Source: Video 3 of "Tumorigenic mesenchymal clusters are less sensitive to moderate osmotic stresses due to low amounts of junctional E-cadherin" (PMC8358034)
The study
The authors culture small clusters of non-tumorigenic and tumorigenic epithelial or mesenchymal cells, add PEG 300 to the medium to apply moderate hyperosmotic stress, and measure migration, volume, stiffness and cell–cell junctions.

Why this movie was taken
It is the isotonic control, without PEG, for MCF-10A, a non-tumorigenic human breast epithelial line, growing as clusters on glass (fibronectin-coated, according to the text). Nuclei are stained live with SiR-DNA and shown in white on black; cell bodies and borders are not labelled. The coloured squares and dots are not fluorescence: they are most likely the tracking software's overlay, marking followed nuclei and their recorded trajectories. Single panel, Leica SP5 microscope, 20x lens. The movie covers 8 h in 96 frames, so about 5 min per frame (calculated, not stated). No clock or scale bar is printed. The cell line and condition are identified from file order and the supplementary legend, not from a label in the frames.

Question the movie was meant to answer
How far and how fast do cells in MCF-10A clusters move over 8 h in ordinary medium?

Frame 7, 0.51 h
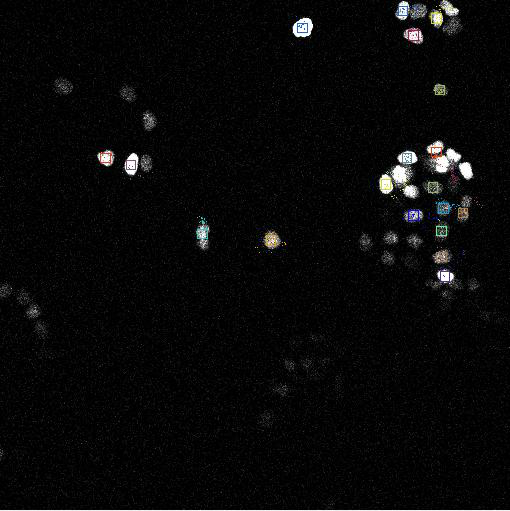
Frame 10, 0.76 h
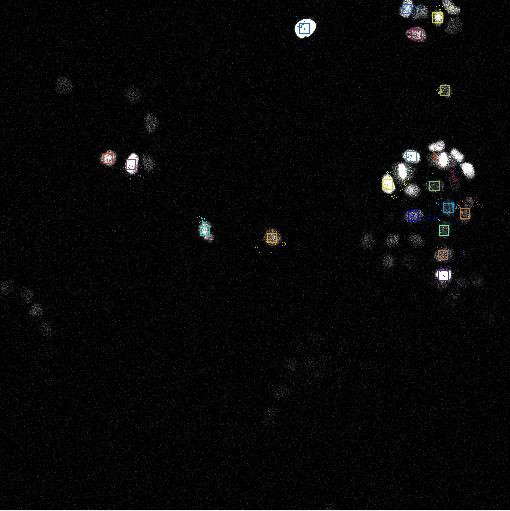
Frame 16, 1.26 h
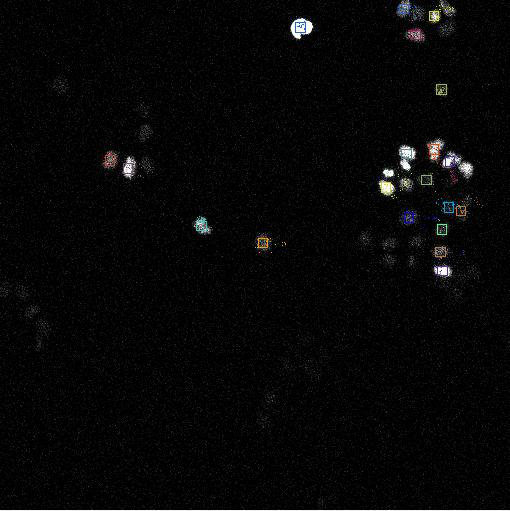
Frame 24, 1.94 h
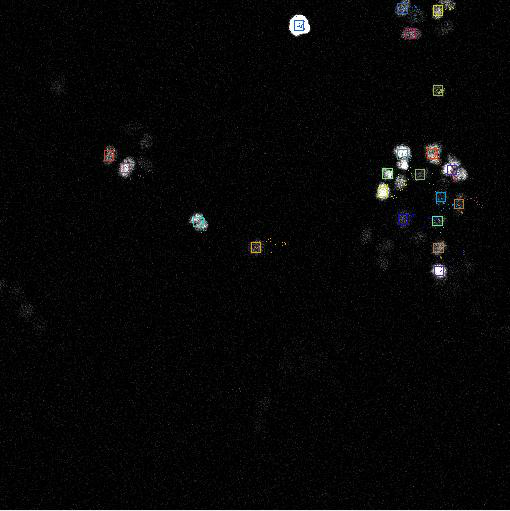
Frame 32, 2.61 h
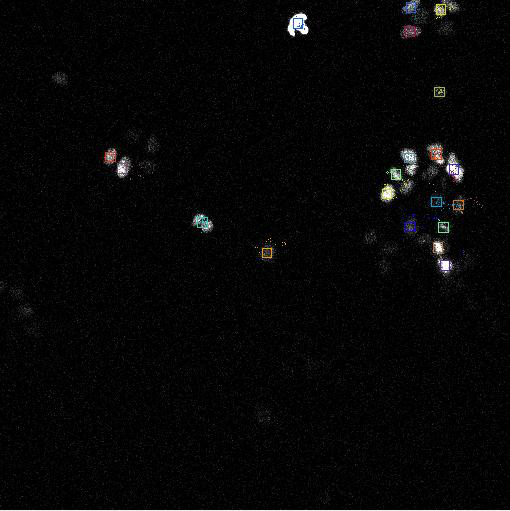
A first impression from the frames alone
Mitoses seem to lengthen during the movie, from about half an hour to more than an hour, and some later ones end badly. Seen in frames: the two earliest dividing cells go from hazy, condensed chromatin (about 0.5 h) to two bodies (0.93 and 1.09 h) in about half an hour, and the lower-edge cell goes from condensing (2.36-2.61 h) to split (2.78 h) at least as fast. Later cells stay compact much longer. The isolated far cell is compact from about 2.69 h and splits at 4.21 h. The upper nucleus of the bright pair is compact and bright by 3.20 h and splits at about 4.5 h. A colony nucleus stays plate-like from about 3.8 to 5.05 h and gives joined lobes. The lone central cell stays round and bright from 6.40 h for over an hour and then breaks up. Established: DNA dyes with light can damage DNA and disturb anaphase, and in other human cells an overlong mitosis can lead to death or p53-dependent arrest. Inference: cumulative dye or light stress slows mitosis, or cells with few neighbours satisfy the spindle checkpoint more slowly. The slow colony cell argues against isolation alone. Counterexample: a nucleus in the top group was bar-like for only about 0.5 h (5.64-6.15 h). The notes do not connect these durations.

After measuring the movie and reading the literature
Later cell divisions took longer in one film
In one 8-hour film of dye-stained human breast cells, all three early divisions that could be timed took about 25 to 35 minutes from chromosome condensation to separation and all five later ones took about 55 to 90 minutes, but the eight cells cannot show whether time under the light, lack of neighbours or chance is the reason.

The cause cannot be tested here: every film has dye and light, and cells without neighbours all divide late. What can be checked is how long divisions take. I followed each nucleus from chromatin condensation to the first frame with two bodies. Three of three early divisions, all in the colony, took 25-35 min. Five of five later ones took longer: an isolated far cell 91 min, a pair cell 86, a colony-edge cell 86, a top-group cell 56 and the lone central cell 86. Far and pair cells brighten abruptly, pass through bilobed and ring forms and split, so they are mitoses.

The pattern is thin. The correlation of onset with duration is 0.57 (p=0.08), or 0.47 (p=0.12) with a cruder semi-automatic timing, and the early/late cut was chosen afterwards. Saturation may shorten the two earliest values. There is no further lengthening among the later five. Most tellingly, the colony's lower-edge cell and the far cell start 15 min apart yet take 25 and 91 min. A few ambiguous nuclei were left out, one of which may be a short division near frame 31.

The claim that late divisions end badly is not upheld: only the edge cell leaves joined lobes. The central cell forms two bodies; the fragments near it drift in from a dying neighbour.

There is no second film of the same condition. PEG and EGTA+PEG films lean the same way, about 45 to 61 and 30 to 45 min, but hand and semi-automatic timing agree poorly in the first, and the longest division in the second is early.

Two published causes fit. In RPE1 under strong blue light, later entry goes with longer mitosis, and time also separates the five clustered cells here. In MCF-10A, low density delays mitosis, and three of three cells with few neighbours were slow here. Two studies of this dye found mitotic duration unchanged, though one saw light-dependent anaphase bridges and the other G2 arrest, which speaks against the dye alone. I rate light and neighbours about equally, with chance close behind.

The source paper's passages, Figs 1 and 5 and supplement text do not report mitotic timing. This is at most a small new case of a known imaging or density effect. Timing divisions in low-light, unstained cultures, with isolated and clustered cells scored separately, would decide it.

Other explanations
1) Few neighbours slow mitosis: about 0.35, not separable from the first. For: 3 of 3 isolated or paired cells took 86-91 min, 4 of 5 clustered cells 25-56 min; the matched lower-edge/far pair (25 and 91 min); PMC10729819 reports misaligned chromosomes and delayed mitosis in low-density MCF-10A. Against: the flank cell took 86 min, though as a colony-edge cell it has fewer neighbours than an interior cell; both later clustered cells are slower than all three early ones. Neighbours were judged by eye, not counted, and not scored in S4 or S8.
2) Chance and event selection: about 0.25. For: n=8, p=0.08-0.12, cut chosen afterwards, several ambiguous events left out, long early mitosis in S8. Against: no overlap between early and later values in the main movie.
3) Measurement bias: contributes. Saturation before frame 7 may shorten two of three early values; the third (lower-edge, 5-6 frames) is unaffected. Censoring at the movie's end removes long late mitoses, so works against the trend.
4) Drift of temperature, pH or medium: possible, untested.
5) Defocused or interphase nuclei: rejected for far and pair cells (abrupt brightening, then two bodies), less firmly for the flank cell.
Probabilities overlap, since causes can combine.

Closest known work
PMC10620154 (opened): nearest. RPE1 in strong 488 nm light: mitosis is longer the later a cell enters it after imaging starts. Same: duration against entry time. Different: cell line, blue light, H2B-FP not SiR-DNA, smaller effect. Left as new: only a possible instance in MCF-10A with a far-red dye, n=8, step-like.
PMC10729819 (opened): MCF-10A at low density, misaligned chromosomes in ~60%, delayed mitosis. Same cell line, supports the neighbour rival; compares density, not time.
PMC10509460 (opened): SiR-DNA gives dose-, time- and light-dependent anaphase bridges, but mitotic duration is unperturbed in four lines; agrees with the one joined-lobe cell, contradicts dye-caused lengthening.
PMC5962532 (opened): SiR-Hoechst causes DNA damage response and G2 arrest, little effect on mitotic duration in RPE1 and U2OS.
PMC12738901 (abstract opening only): mitotic timing as a measure of phototoxicity.

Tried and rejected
A steady, dose-like increase: rejected within the later five (18, 17, 17, 11, 17 frames). Automatic detection of condensed nuclei: dominated by early fading and debris, used only to nominate candidates, so the census is not exhaustive. Half-height timing: fails in saturated or crowded nuclei, poor in S4. Left out as ambiguous in the main movie: (142,132), plate from about frame 68 for at least 14 frames; (440,210), a bar at about frames 31-37 that might be a short division and would then speak against the step; (22,316); the always-saturated top cell that breaks into several bodies from frame 78. MDCK and MDA-MB-231 movies not scored. Searches for MCF-10A mitotic timing with SiR-DNA gave nothing direct.

